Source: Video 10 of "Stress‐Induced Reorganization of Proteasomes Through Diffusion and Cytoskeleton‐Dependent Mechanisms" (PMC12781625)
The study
The authors tag proteasome subunits with fluorescent proteins at their own genes, then image where proteasomes are and how they move in resting cells and in cells under stress, for example after adding protein aggregates.

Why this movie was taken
It belongs to the single-particle tracking experiments, in which the positions of individual spots are linked from frame to frame to measure movement. The text cites it for live HEK293A cells expressing PSMD14-eGFP, a tagged subunit of the proteasome's 19S regulatory particle (green). Imaging is TIRF, which mainly lights up the part of the cell closest to the coverslip. Two panels, A and B, are shown side by side; the caption does not say what differs between them (resting versus aggregate-treated cells is possible, but unsure). The printed clock runs from 0.000 to 13.475 s. Tracking exposures were 5 ms; many frames in this file are repeats. The camera pixel size was 107 nm; the scale bar length is not given.

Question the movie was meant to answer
How do individual tagged proteasome particles move near the cell surface over several seconds?

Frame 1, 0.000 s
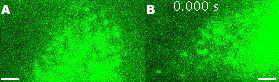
The system is the pool of proteasomes lying just above the adhered membrane of living HEK293A cells. A 26S proteasome is a 20S proteolytic barrel capped at one or both ends by 19S particles, which bind ubiquitinated proteins, unfold them with ATPases and feed them inward. The tagged subunit, PSMD14, is the 19S deubiquitinase that strips off the ubiquitin chain as the substrate enters, so its signal reports 19S-containing complexes, whether or not they are capping a core or working.

In other studies proteasomes both diffuse through the cytoplasm and associate with cytoskeleton, membranes and condensates (PMC8961600), and myristoylation of the 19S subunit Rpt2 can anchor them at the plasma membrane (PMC10686573). A free complex of this size probably moves at around a micrometre squared per second, so it would cross the thin TIRF layer within tens of milliseconds. A spot that holds its place for longer is probably slowed by substrate, membrane, cytoskeleton or a larger assembly. Tracking should separate these behaviours.

At the start, PSMD14 is abundant in both cells. It merges into a near-saturated haze over the cell interior in A and the cell body in B, where single complexes cannot be resolved. Toward the sparser margin in B, it resolves into compact spots, a few of them isolated. Each may hold one proteasome or several, and one frame cannot show whether they move.

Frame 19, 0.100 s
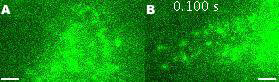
Most proteasomes in the sparse margin of B are highly mobile, but a few already hold their places. The pattern of PSMD14 spots rearranges at every 25 ms clock step, and by 0.100 s the initial arrangement is gone. No consistent inward or outward stream appears, which fits Brownian motion better than transport along microtubules. At around a micrometre squared per second, a complex would move about 0.3 µm sideways per step, and it could also leave or enter the thin TIRF layer, so most spots in successive views are probably different proteasomes.

Against this turnover, one isolated spot at the outer edge stays within about 0.1 µm at 0.050, 0.075 and 0.100 s. Three steps at one place would be unlikely for a free complex, so this one is probably briefly bound or caged.

In A, the haze also thins and breaks into patches, and the dense zone in B loosens. Bleaching of eGFP could contribute alongside redistribution, so this dimming is not evidence that proteasomes are lost. A's particles remain too crowded to compare with B's.

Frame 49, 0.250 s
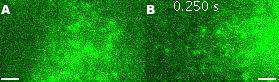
Proteasomes in B's sparse margin keep exchanging in and out of view, while one near the cell body holds its place. Many PSMD14 spots still rearrange at each clock step. Their number is low around 0.175 to 0.200 s, rises by 0.225 s, then drops. Bleaching is one-way and could not produce that rebound, so complexes probably diffuse through the thin TIRF layer, with eGFP blinking as a possible contributor.

At the border between B's margin and its cell body, a spot is present at every step from 0.100 to 0.250 s and stays within about 0.2 µm, while neighbours come and go around it. A complex diffusing at a micrometre squared per second would typically have travelled about 0.8 µm in that time, so this is probably a proteasome, or a small group, bound or confined at one site. Repeated replacement at the same spot is less likely over seven steps.

A's haze dims further, and its bright patches form and dissolve within a step or two, suggesting crowded, mobile complexes rather than fixed assemblies. B's lower dense lobe also fades, possibly from bleaching plus dispersal.

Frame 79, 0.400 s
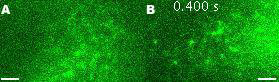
A confined proteasome signal now stands out clearly from the mobile pool in B. Near the cell body, the PSMD14 spot that held its place before 0.250 s is still there at every step to 0.400 s, within about 0.2 µm, dimming only at 0.325 s. That dip fits eGFP blinking or a brief excursion upward rather than departure. With neighbours crowding in from 0.375 s, its signal looks elongated, but its peak does not move. At the outer edge, another spot present at 0.325 s shifts only about 0.3 µm by 0.375 s and then holds through 0.400 s. A particle diffusing at a micrometre squared per second would typically travel about 0.5 µm in 75 ms, so this one is probably bound or caged too.

Elsewhere pausing is shorter: another spot holds its place from 0.350 to 0.375 s, and the nearest spot at 0.400 s lies well away, so it was either released or replaced. Most other neighbours still turn over at each step.

A's haze keeps thinning, consistent with bleaching, and short-lived spots begin to separate from it. Whether A's proteasomes move differently from B's remains unclear.

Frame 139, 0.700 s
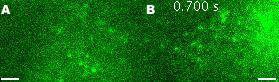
Proteasomes can hold one site near the membrane for hundreds of milliseconds and then be lost abruptly. In B, the PSMD14 spot near the cell body, in place since 0.100 s, keeps a fairly steady brightness through 0.475 s, weakens at 0.500 s and is gone by 0.525 s. Sudden loss fits release from a binding site, bleaching of its last eGFP, or movement out of the TIRF layer. The elongated signal around it at 0.400 s was probably neighbouring complexes, which dispersed by 0.450 s and left this one behind.

The outer spot seen at 0.400 s holds through 0.450 s and then drops out, but its site is occupied again at 0.525 and from 0.575 to 0.600 s. Blinking, or a small retentive region that catches successive complexes, would explain this.

In A, the thinning haze reveals the same behaviour. One spot low in the cell stays within about 0.3 µm from 0.450 to 0.650 s and is missing at 0.675 s, and an upper one moves little from 0.625 to 0.700 s. Slowing therefore occurs in both cells, amid continuing fast exchange, but the panels cannot be ranked.

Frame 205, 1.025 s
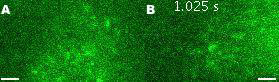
Fast exchange dominates near the membrane, with a few sites revisited by proteasomes. In B's margin the outermost PSMD14 spot at 0.750 s is gone by 0.775 s, and the one at 0.800 s lies about 0.8 µm away, so it is either a fast complex or a new one. The margin fills with several spots at 0.875 to 0.900 s and thins again at 0.975 s. Because numbers recover, this probably reflects proteasomes crossing the thin TIRF layer, with blinking possible. The bright spot at 1.025 s has a counterpart within about 0.3 µm at 0.950 and 0.975 s and only one clear gap, at 1.000 s, so a complex blinking or bobbing at one site is plausible, as is a return.

In A, the upper spot that moved little before 0.700 s is last seen at 0.725 s. Another upper one shifts only about 0.3 µm from 0.800 to 0.850 s. Lower down, the site that held a spot until 0.650 s is occupied again at 0.725, 0.750 and 0.800 s. Local binding sites could cause this, but so could chance in a crowded cell.

B's dense zone loses its near-saturated core by 0.750 s, then fades unevenly, suggesting bleaching plus local fluctuation rather than proteasome loss.

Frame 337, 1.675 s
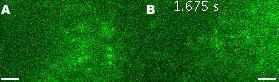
Proteasome turnover near the membrane continues in both cells, punctuated by pauses of about 100 ms. In B, the bright PSMD14 spot seen at 1.025 s keeps its place through 1.150 s, fainter at 1.075 and 1.100 s, then signal shifts outward over 1.175 to 1.200 s by about half a micrometre and leaves. This fits a pause of about 125 ms followed by escape, although replacement is possible. Closer to B's cell body, another spot stays within about 0.3 µm at every step from 1.400 to 1.500 s. The margin's population otherwise fluctuates: two isolated spots appear farther out at 1.350 s, several occupy new positions at 1.450 and 1.575 s, and only weak, diffuse signal remains at 1.675 s. No direction persists, so diffusion into and out of the thin TIRF layer still explains more than transport.

In A, an upper neighbourhood contains a spot at every step from 1.325 to 1.500 s. Its hops reach about a micrometre before 1.425 s and then shrink below 0.4 µm, so a mobile complex may have slowed, or several may have passed. The three aligned spots at 1.675 s have no predecessor one step earlier, so they do not establish movement along a filament.

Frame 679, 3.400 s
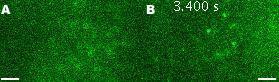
Most proteasome spots near the membrane are replaced within a few 25 ms steps, but B shows one clear longer stay. A PSMD14 spot near B's cell body remains within about 0.5 µm at every step from 2.925 to 3.075 s, and is gone by 3.100 s. A free complex moving at a micrometre squared per second would typically have travelled about 0.8 µm and probably left the thin layer, so temporary confinement fits. At 2.975 s its signal merges with neighbours, so a swap there is possible.

Other candidates are weaker. Two of A's three aligned spots have counterparts about 0.25 µm away at 1.700 s, and all three are gone by 1.725 s, which weakens the idea of complexes held along a filament. An isolated spot far out in B's margin at 2.525 s has near counterparts until 2.625 s, with one gap. The bright B spot at 2.825 s is absent at 2.850 s, so its faint counterpart at 3.100 s is probably a different complex.

Several compact spots stand out in B at 3.400 s, although the surrounding haze has dimmed since the start. Bleaching has probably lowered the background, while unbleached proteasomes diffuse in from deeper cytoplasm. A's haze is now flatter, but bleaching and crowding still prevent a mobility comparison.

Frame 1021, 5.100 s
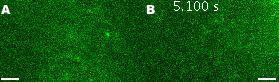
Proteasomes keep exchanging near the membrane in both cells, yet several stay long enough to follow. In A, an upper PSMD14 spot remains within about 0.4 µm from 3.525 to 3.675 s and is gone by 3.700 s. In B's margin, an isolated spot holds within about 0.2 µm at every step from 3.775 to 3.875 s, then moves about 0.6 µm by 3.925 s. Another in B stays within about 0.15 µm from 4.650 to 4.725 s. A complex free to diffuse at a micrometre squared per second would typically move 0.5 to 0.8 µm over such times, so brief binding or caging fits, and the margin spot looks like a pause followed by release.

Most other visits last one or two steps. None of B's compact spots at 3.400 s has a counterpart in place at 3.425 s, and A's bright spot at 5.100 s was absent one step earlier. In A, the peripheral spot at 4.250 s and its neighbour at 4.525 s are separated by empty steps, so replacement explains them better than tethering.

Spots are plentiful in A near 3.675 s and few near 4.825 s. These rises and falls suit small numbers of complexes diffusing through the thin TIRF layer.

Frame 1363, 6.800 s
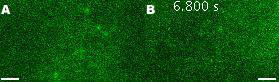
Proteasomes are still mostly passing through the layer near the membrane, and pauses are rarer in this interval. The clearest is near B's cell body, where a PSMD14 spot stays within about 0.3 µm at every step from 5.625 to 5.725 s and is then lost. Brief binding or caging fits, because a free complex would typically have moved about 0.6 µm in that time.

A's lower edge shows the opposite. A bright spot there at 5.950 s is gone one step later, the site is empty until 6.225 s, and an even brighter spot occupies it only at 6.250 and 6.275 s. These are probably separate visits rather than one slowed complex.

Elsewhere in A, the site of the bright spot at 5.100 s is occupied again at 6.800 s, with only isolated appearances near it at 5.875 and 6.400 s, so new arrivals are more likely than one tethered complex.

In B, few spots stand out at 5.100 s, several appear across the margin and near the cell body at 5.675 s, and most are absent by 5.950 s. That rebound argues for continued supply from deeper cytoplasm, since bleaching alone could only deplete the signal. No shared direction appears.

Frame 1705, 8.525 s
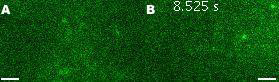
Most proteasomes visit the layer near the membrane for only a step or two, but A shows one that appears to pause and then move on. An upper PSMD14 spot holds within about 0.3 µm from 7.925 to 8.075 s, missing only at 8.000 s. The nearest signal then lies about 0.4 µm away at 8.100 s and 0.7 µm away at 8.125 s, before it is lost. Binding or caging for about 150 ms followed by release would look like this, although a swap with a passing complex is possible.

In B, arrivals now stand nearly alone. A compact spot in the margin is present at 7.350 and 7.375 s and gone by 7.400 s. A bright one farther from the cell body at 8.225 s has only much fainter counterparts, about half a micrometre away or less, at the next two steps. Its extra brightness could mean a complex closer to the coverslip, a doubly capped proteasome with two PSMD14 copies, or several together.

Another upper site in A is visited at 6.800, 7.100 and 7.675 s, but it is empty for many steps between these visits. Successive proteasomes therefore explain it better than one trapped complex that blinks.

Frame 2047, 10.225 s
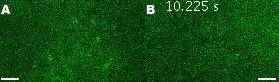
Proteasomes still visit the layer near the membrane in short, scattered bursts, and a few linger. In A, an upper PSMD14 spot creeps through about 0.5 µm over the steps from 8.600 to 8.725 s and is lost by 8.775 s. In B's sparse margin, a spot stays within about 0.2 µm from 10.000 to 10.075 s, disappears for one step and is back at the same place at 10.125 s. A free complex would typically have moved about 0.7 µm by then, so a bound or caged proteasome that blinked fits, though a second arrival at a retentive site would look the same.

Other arrivals are brief. B's spot nearest the cell body's edge at 8.525 s has no match in place one step later, so the one near its site at 8.800 s is probably a newcomer. A bright spot in A at 9.100 s lasts a single step, and one in B at 9.375 s has moved about 0.4 µm, or been replaced, by 9.400 s. That such spots stay bright this late suggests that unbleached complexes still enter from deeper cytoplasm.

A's upper region is visited often from 9.100 to 10.225 s, but positions shift between steps, which fits repeated passage better than one anchored proteasome.

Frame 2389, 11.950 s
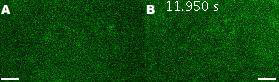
Proteasomes near the membrane still mostly pass through quickly, but B now gives its best late evidence of local retention. At the margin site where a PSMD14 spot had paused near 10.1 s, weak signal returns at 10.325 s and a bright spot sits at the same place, within about 0.2 µm, from 10.450 to 10.500 s, then is gone. Several nearby places of the same size stay empty over this time, so a small binding site, or one complex bobbing in and out of the TIRF layer, fits better than chance.

Nearer B's cell body, another spot can be followed from 11.575 to 11.750 s. It wanders within about 0.8 µm, with little movement from 11.650 to 11.700 s, and disappears at 11.775 s. Slow or confined diffusion fits this better than transport, because the steps reverse direction.

A's two neighbouring spots at 11.075 s resemble a pair at 11.650 s, but they do not mark a retained structure. The first pair is gone within one step, and bright spots at 11.600 and 11.675 s appear at other places, with only one site shared. Mobile complexes arriving by chance explain this. Few distinct spots remain in either cell at 11.950 s.

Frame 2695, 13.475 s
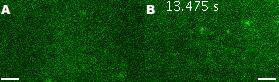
Proteasomes end the movie as they spent most of it, making short visits to the layer near the membrane, with an occasional slower one. In A, two bright PSMD14 spots near the cell's edge at 12.200 s are no longer bright or in place at 12.225 s. A fainter one stays within about 0.3 µm from 12.150 to 12.200 s. An upper spot at 12.200 s resembles one at 12.450 s, but the site is empty between them, so these are probably separate visits.

B ends with a followable complex. The brighter spot at 13.475 s has counterparts at every step from 13.375 s: it moves about half a micrometre outward from the cell body, then stays within about 0.4 µm from 13.425 s. This fits slow or partly confined diffusion, and one such path does not show transport. Its brightness this late suggests that complexes deeper in the cytoplasm, outside the illuminated layer, still supply unbleached eGFP.

Taken together, the movie supports mainly mobile proteasomes, with a minority pausing near the membrane for about 0.1 to 0.2 s and one site in B held for 0.4 s. It shows no tethering lasting seconds and no directed transport, and bleaching and crowding leave A and B unranked by eye.

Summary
A proteasome's 19S particle captures ubiquitinated proteins, and its subunit PSMD14 removes their ubiquitin as the 20S core takes them in. PSMD14-eGFP therefore reports 19S-containing complexes, working or idle. At 0.000 s they crowd the layer near the coverslip in both cells, resolving into spots mainly in B's sparse margin. By 0.100 s that margin has rearranged, and its spot number falls and rebounds by 0.225 s, as expected if complexes diffuse through a thin illuminated layer. Throughout the movie most spots are replaced within one to four 25 ms steps. A minority hold their places: one site in B from at least 0.100 to 0.500 s, one in A from 0.450 to 0.650 s, and later ones for about 0.1 to 0.2 s, probably through binding or caging. The haze fades steeply by 0.400 s and more slowly afterward, most likely from bleaching rather than proteasome loss. Bright spots still arrive late and one in B can be followed from 13.375 to 13.475 s, so unbleached complexes probably come from deeper cytoplasm.

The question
The movie answers this in outline. Most proteasomes near the cell surface are mobile: spots recur near the same place more often than chance for only about 75 to 100 ms, and the spread of their signal from step to step suggests roughly 1 to 2 µm²/s if each pixel is 107 nm. Displacements average to zero, so no directed transport appears. A minority pause, typically for about 0.1 to 0.2 s and once for 0.4 s, and one in A at 7.925 to 8.125 s appears to pause and then move off. No tethering lasting seconds is visible. Fast complexes often leave the layer between steps, and blinking, bleaching and new arrivals can end or mimic a pause, so exact diffusion coefficients and bound fractions need the full tracking analysis. Both cells show pauses, but early crowding in A, bleaching and undefined panel conditions prevent any conclusion about how A and B differ.

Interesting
First, two sites in B look retentive. One near the cell body stays occupied from 0.100 to 0.500 s, and one in the margin is occupied at 10.000 to 10.125 s and again at 10.450 to 10.500 s. They could be membrane, cytoskeleton or substrate contacts; Rpt2 myristoylation is a known membrane anchor (PMC10686573). Confidence is moderate for retention and low for its cause. Test an Rpt2 mutant that cannot be myristoylated, and co-image actin and endoplasmic reticulum.

Second, the haze does not recover, although bright spots keep arriving (3.400, 8.525 and 13.475 s). Supply from deeper cytoplasm may be too slow, or itself too bleached, to refill the layer. Confidence is moderate for continued supply and low for its rate. Vary laser power, add dark intervals and measure recovery after bleaching.

Third, spots differ in brightness, with especially bright ones in A at 6.275 and 9.100 s and in B at 8.225 and 10.025 s. This could reflect singly and doubly capped proteasomes or clusters, but depth in the evanescent field also changes brightness. Confidence is low. Count bleaching steps in fixed cells and co-label a 20S subunit.

